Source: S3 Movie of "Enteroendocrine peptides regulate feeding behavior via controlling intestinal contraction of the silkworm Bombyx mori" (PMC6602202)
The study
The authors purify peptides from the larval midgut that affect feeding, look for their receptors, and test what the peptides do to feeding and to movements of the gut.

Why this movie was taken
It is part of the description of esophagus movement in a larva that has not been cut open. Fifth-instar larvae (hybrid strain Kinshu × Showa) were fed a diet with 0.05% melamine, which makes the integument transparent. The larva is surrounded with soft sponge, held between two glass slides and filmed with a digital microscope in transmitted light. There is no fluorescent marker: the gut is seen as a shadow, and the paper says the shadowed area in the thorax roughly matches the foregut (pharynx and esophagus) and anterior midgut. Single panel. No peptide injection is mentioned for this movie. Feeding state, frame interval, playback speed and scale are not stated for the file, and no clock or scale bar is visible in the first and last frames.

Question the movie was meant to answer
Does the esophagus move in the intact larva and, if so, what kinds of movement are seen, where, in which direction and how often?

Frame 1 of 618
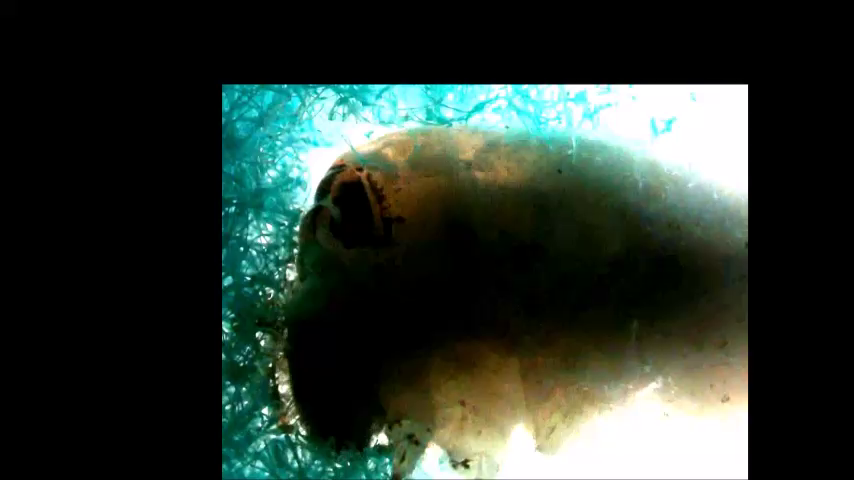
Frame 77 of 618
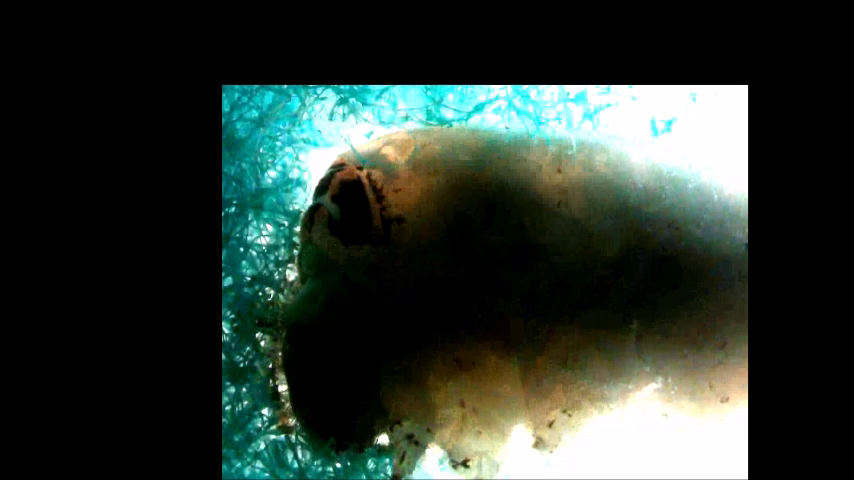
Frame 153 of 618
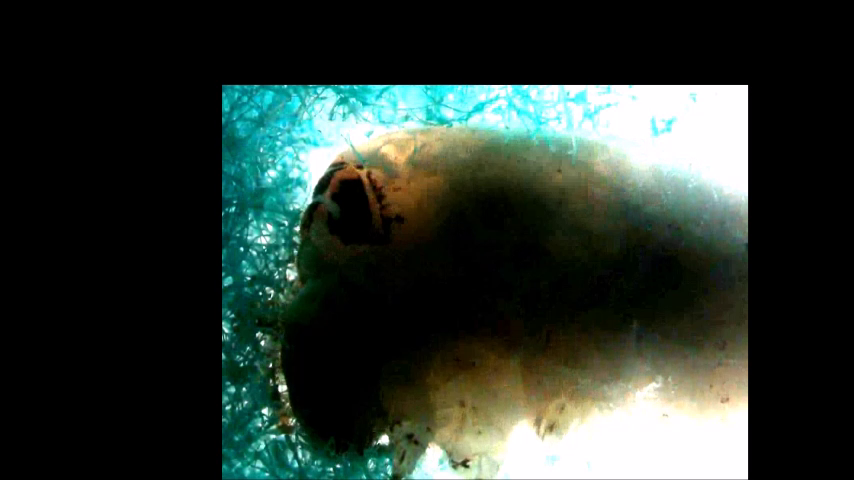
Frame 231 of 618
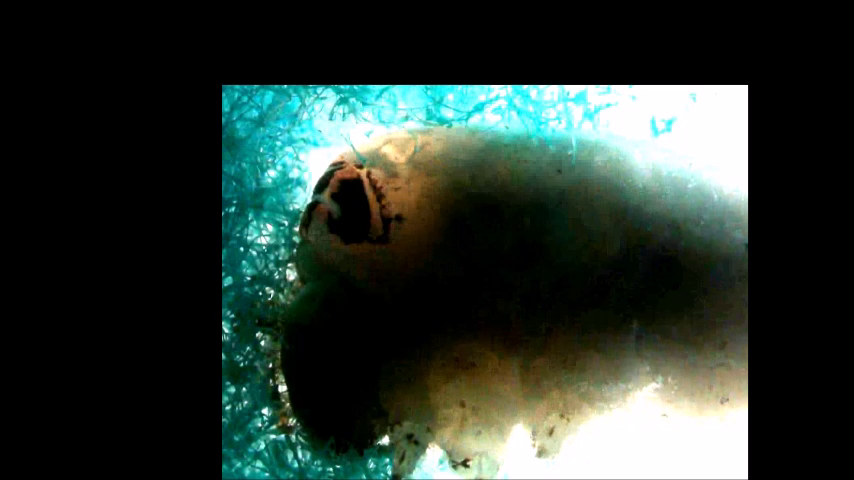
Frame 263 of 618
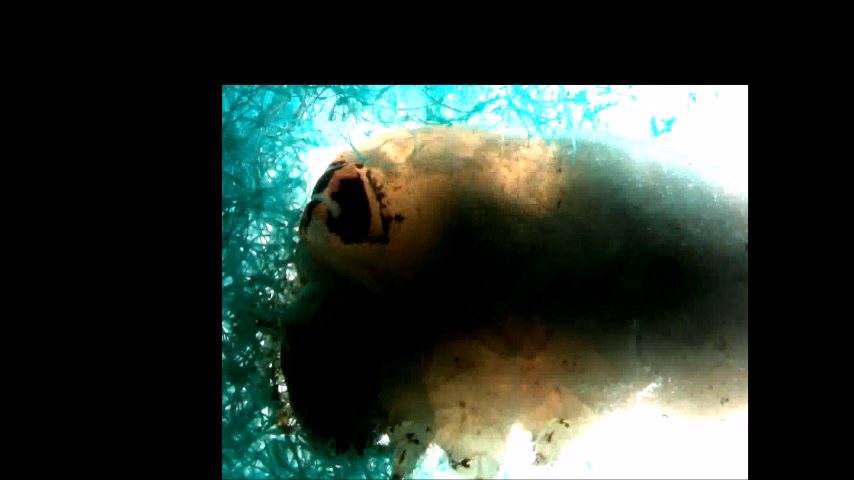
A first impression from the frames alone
Only headward contraction waves are seen, with no convincing midgut-directed wave. Frames show: each well-followed narrowing (33-60, 109-139, 171-207, 549-597) opens behind mid-back and slides toward the marking while skin spots stay fixed. About fifteen cross mid-back, and none was followed the other way. Established: swallowing should push food toward the midgut, and caterpillar guts have a valve that resists backflow. Inference: this may be an idle, mixing or reflux-like motor state, or a response to confinement, rather than normal feeding peristalsis. Faint midgut-directed waves could have been missed.

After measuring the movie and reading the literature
Silkworm gullet waves run toward the mouth
In a whole silkworm larva, 20 of 21 clear squeezing waves in the gullet travelled toward the mouth rather than the way food goes, and the source paper already describes waves with this direction and about this rate.

Several tests could not be run: no contents can be followed, no freely held larva was filmed, the frame rate is not stated, and the deep shadow is too dark to read. So direction is measured here, but transport and cause are not.

The first reader saw light gaps slide from behind mid-back toward the thoracic marking and guessed at an idle, reflux-like or confinement-driven state. The movement is real; the guess is not supported.

Along the dorsal edge of the shadow, 20 of 21 clear narrowings in S3 appear first toward the tail and later toward the head. Shadow width gives 24 of 26. The one exception, near frames 127-161, scores tailward at a loose threshold, although it later widens headward. Reversing or mirroring the movie makes the same code report tailward waves, and the headward excess is larger than in shuffled controls. Skin marks stay within about one pixel while a gap slides 60-90.

Other measurements were weaker. Short-distance lags and a Fourier ratio did not settle direction in this block-frozen file. Dark bands were headward or mixed depending on the settings, and rows inside the shadow were mixed. Faint tailward waves there are not excluded. In S4, a second intact larva, 20 of 20 events at the loose threshold run headward, and 13 of 14 at the strict one, but no S4 window is significant against shuffling alone.

The source paper then identifies the movement. Citing this movie, it describes a 'forward contraction wave' of 35-45 per minute 'from the junction between the esophagus and the midgut toward the pharynx', with a period of 1.3-1.7 s, and a rarer squeeze at the junction. If the file plays at 30 frames per second, our 12-14 waves and 39-frame period agree. The three rear constrictions would be more frequent than the stated 5-6 per minute, so that match is loose.

The paper also argues against an idle state: in its Fig 6D the waves persist in fed larvae, fade without food and return on refeeding. Fed and unfed larvae were held the same way, so holding alone does not set the rate. That evidence concerns rate; whether holding affects direction is untested.

Fig 7 draws food moving inward and says nothing about a wave running against it. What is left beyond the paper is an event count and that open question. Filming an opaque meal in a fed, loosely held larva would answer it.

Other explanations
1) Idle or non-feeding state, 5%. Against: in Fig 6D (n = 5 larvae) waves persist for 24 h with food and fall to about 10/min or less by eye at 8-16 h without food, recovering on refeeding. That is rate, not direction, and the feeding state of the S3 larva is not stated. 2) Confinement, 10%. Fed and non-fed larvae were observed by the same held-between-slides method yet differ in rate, so holding alone does not set the rate. Its effect on direction cannot be tested: no free larva was filmed. 3) Reflux or regurgitation, 5%. No contents are visible; cannot be tested here. Mixing is equally untested. 4) Aliasing of midgut-directed waves, 2%. Patches advance headward over successive updates. The true capture rate is not known. 5) Body movement or lighting, 2%. Skin marks stay within about 1 px. 6) Faint tailward waves inside the shadow: not excluded, since those rows are unreadable and mixed.

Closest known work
PMC6602202 (source, opened): nearest known; same movie, wave, direction and rate. It cites ref [24] for the two contraction types, which I could not identify or read. Left as new: only an event count of direction at the dorsal edge. PMC3429060 (locust stomatogastric system, opened): searches for wave direction gave no match. PMC3841069 (blowfly crop), PMC4900654 and PMC10291339 (Manduca gut imaging): openings only, not opened, no wave direction seen.

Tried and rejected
20-px cross-correlation: zero lag dominates because of block freezing. Global Fourier ratio: inside surrogates. Dark components: depend on detrending. Rows inside the shadow: nearly black, mixed signs. First ventral plot: dominated by lighting and leg movement; later ventral rows mixed for dark bands. S4 window surrogates: not significant one by one. Fall in S4 after injection: not measured because view and brightness jump at frames 227-233. Eight literature searches found no closer open paper.

